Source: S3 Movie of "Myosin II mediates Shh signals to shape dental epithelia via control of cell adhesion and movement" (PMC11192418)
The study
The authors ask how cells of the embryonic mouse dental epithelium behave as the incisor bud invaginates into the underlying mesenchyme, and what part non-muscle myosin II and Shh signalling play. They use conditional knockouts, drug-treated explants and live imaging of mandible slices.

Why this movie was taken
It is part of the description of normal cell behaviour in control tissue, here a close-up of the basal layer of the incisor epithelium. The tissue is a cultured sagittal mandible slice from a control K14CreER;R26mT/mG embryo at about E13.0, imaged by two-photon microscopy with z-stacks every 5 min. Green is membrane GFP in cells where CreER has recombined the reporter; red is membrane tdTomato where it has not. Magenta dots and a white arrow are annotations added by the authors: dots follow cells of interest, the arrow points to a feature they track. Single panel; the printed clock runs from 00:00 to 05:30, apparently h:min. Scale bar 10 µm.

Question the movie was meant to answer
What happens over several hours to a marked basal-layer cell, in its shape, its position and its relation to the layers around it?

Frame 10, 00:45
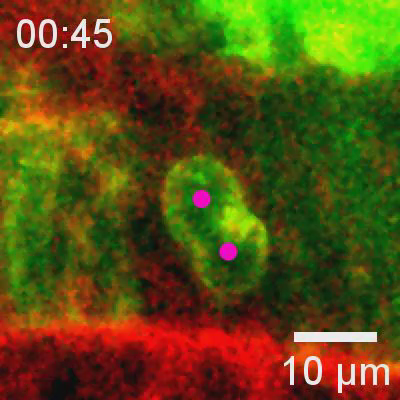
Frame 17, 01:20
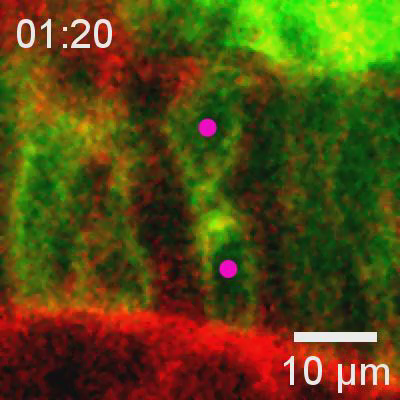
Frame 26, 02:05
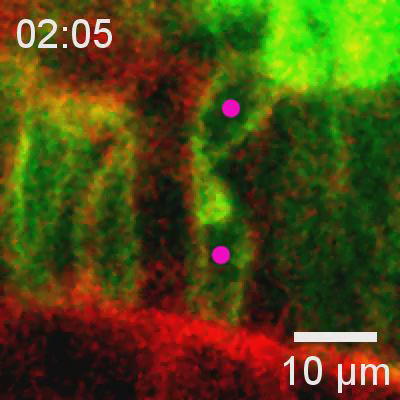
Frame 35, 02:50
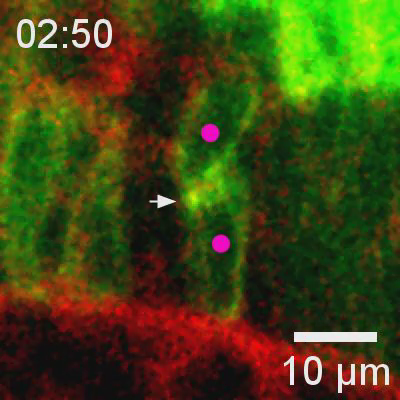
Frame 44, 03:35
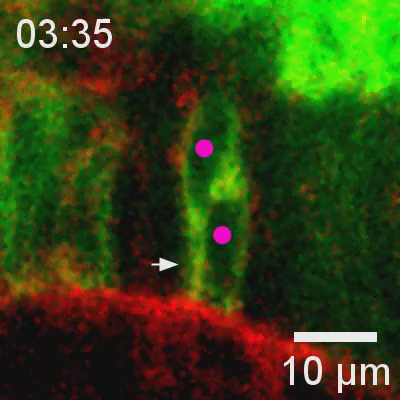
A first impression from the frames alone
The division axis becomes steeper after cytokinesis, yet both daughters apparently end as basal cells. Seen: the daughters separate obliquely at 00:40-00:45. By 01:20 their axis lies almost along the height of the layer, and the upper daughter has no visible basal contact. It nevertheless regains basal reach by about 03:30-03:35 and keeps it. Known: in stratified epidermis, oblique divisions are often corrected during telophase toward planar or perpendicular, and perpendicular outcomes are usually linked to a suprabasal daughter. Inference: in the incisor bud, post-mitotic steepening may be a temporary mechanical displacement rather than a fate decision. Scoring fate from division angle, or from position in the first two hours, would then misclassify this lineage. An unseen retained process could explain the return without any reversal of fate.

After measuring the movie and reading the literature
Upright sister cells can both stay basal
In one filmed division in a mouse tooth bud, the two daughter cells first stacked one above the other, but almost three hours later the upper one had stretched back down to the base, so early stacking did not show where it would end up.

The tests that would settle the interpretation cannot be run here: there is no 3D stack, no layer marker and no force measurement, and only three lineages can be measured, all chosen by the authors as examples.

What is seen is clear. In one basal cell the daughters separate obliquely and then stack. The line joining the authors' dots falls from 26 degrees off vertical at 00:45 to 12 at 01:00 and 8 by 01:10-01:20; outlines segmented independently agree. Most of the swing occurs while the neck narrows, so it is mainly a telophase event, and it returns the pair near the mother's own axis. It is not permanent: the axis ends at 9-16 degrees.

The upper daughter rises to about 27 µm above the basal boundary, with the sisters nearly 19 µm apart. After 02:50 a bright front descends one flank and reaches the boundary by about 03:35-03:40. A two-flank test shows a sustained step on that side (left/right ratio from 0.77-1.1 to about 1.6) and none on the other. It also corrects an easy overstatement: the flank was never dark, because the lower sister's edge lies there, so a thin retained process remains possible.

Steepening occurs in 3 of 3 measured lineages, from 26, 33 and 79 degrees. Two upper daughters re-enter and one, in S2, becomes suprabasal. Early angle therefore did not sort these three outcomes. The evidence is thin: S2 is the only contrary outcome, it was followed for less time than S3 needed to return, and it obeys the epidermal rule. Separations of S3 and S2 already differ by two hours, so the first reader's two-hour warning shrinks to roughly the first hour.

The main result belongs to the source paper. Its text says an apical daughter may enter the suprabasal layer or reinsert, and the S3 legend names this movie as re-entry after vertical division. Figure 5 and S6 Fig show control live imaging but plot cell movement, not division axis. Telophase reorientation tied to basal contact is known in epidermis, and protrusive reinsertion in intestinal organoids. In epidermis, telophase angle is reported to predict position; one of those papers raises reintegration as a possibility it could not follow.

What is left is a time course the paper does not plot, and a possible contrast with epidermis that needs many 3D lineages. A mechanical cause, real detachment and any reversal of fate are untested.

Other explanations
1. A thin basal process kept throughout, hidden beside the lower sister or out of plane, later thickened: about 40%, compatible with the axis account. For: single plane; left-flank signal before the front is above background; basal processes persist through mitosis in intestinal organoids. Against: the bright front moves down progressively, with no excess green below it. Not excluded.
2. Telophase correction as in epidermis, steepening marking a suprabasal outcome: about 20% as the general rule here. For: same 10-15 min timing and no visible apical-daughter contact; S2 fits. Against: 2 of 3 pairs re-enter.
3. Plane or drift artefact: about 7%. Against: outlines agree with dots, continuous change, repeat in S2 and S5.
4. The foot belongs to the lower sister or a neighbour: about 8%. Against: continuous with the lower left edge of the upper daughter; tracked that way by the authors.
5. Reversal of a suprabasal fate: cannot be tested without markers.

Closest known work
All by passages, not in full.
- PMC11192418 (source; opened): NEAREST. Same cell, same re-entry; no axis time course.
- PMC6959978, Lough 2019 (opened): oblique epidermal divisions correct within 1 h; loss of apical-daughter basal contact goes with perpendicular. Same early steepening; followed 1 h, while here reach returns at about 2.8 h.
- PMC10115442, AGS3 2023 (opened): most correction in 10-15 min; says daughters might reintegrate but could not be followed; telophase angle reflects fate in epidermis.
- PMC6592681, Box 2019 (opened): telophase angle above 45 degrees to the basement membrane predicts asymmetric position in epidermis. S3 (1 lineage) differs at its first split; S5 only after rotating.
- PMC6023609, McKinley 2018 (opened): mTmG intestinal organoid daughters extend actin-driven protrusions to the basal surface. Same kind of re-entry, other tissue.
- PMC5702049, Carroll 2017 (opened): basal tethers, reinsertion; spindle angle not a reliable measure of sister separation.
- PMC12324399 (opened): basal reinsertion with neighbour exchange in organoids.
- PMC4760321, molar placode (opened): vertical divisions from fixed spindles; no re-entry in passages read.
LEFT AS NEW: the measured axis and separation time course, in 3 lineages.

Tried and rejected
- "No green below the upper daughter before 02:50" (my first wording): rejected. A check shows flank signal above the neighbour strip; only the bright front is absent.
- "Position in the first two hours would misclassify": narrowed, because S3 and S2 separations already differ at 120 min.
- Neighbour-strip peak (96 at 03:25-03:40): the strip covers the authors' white arrow, so it is ignored (inference from position).
- Automatic boundary height in S2 and S5: jumps in several frames; heights from them not used.
- S1 b-2 and S4 apical pairs: by eye only. S1 ends about 90 min after division; one S4 daughter's dot disappears by 05:00, so fate is unscored.
- Salivary and ureteric bud searches: no matching paper used.

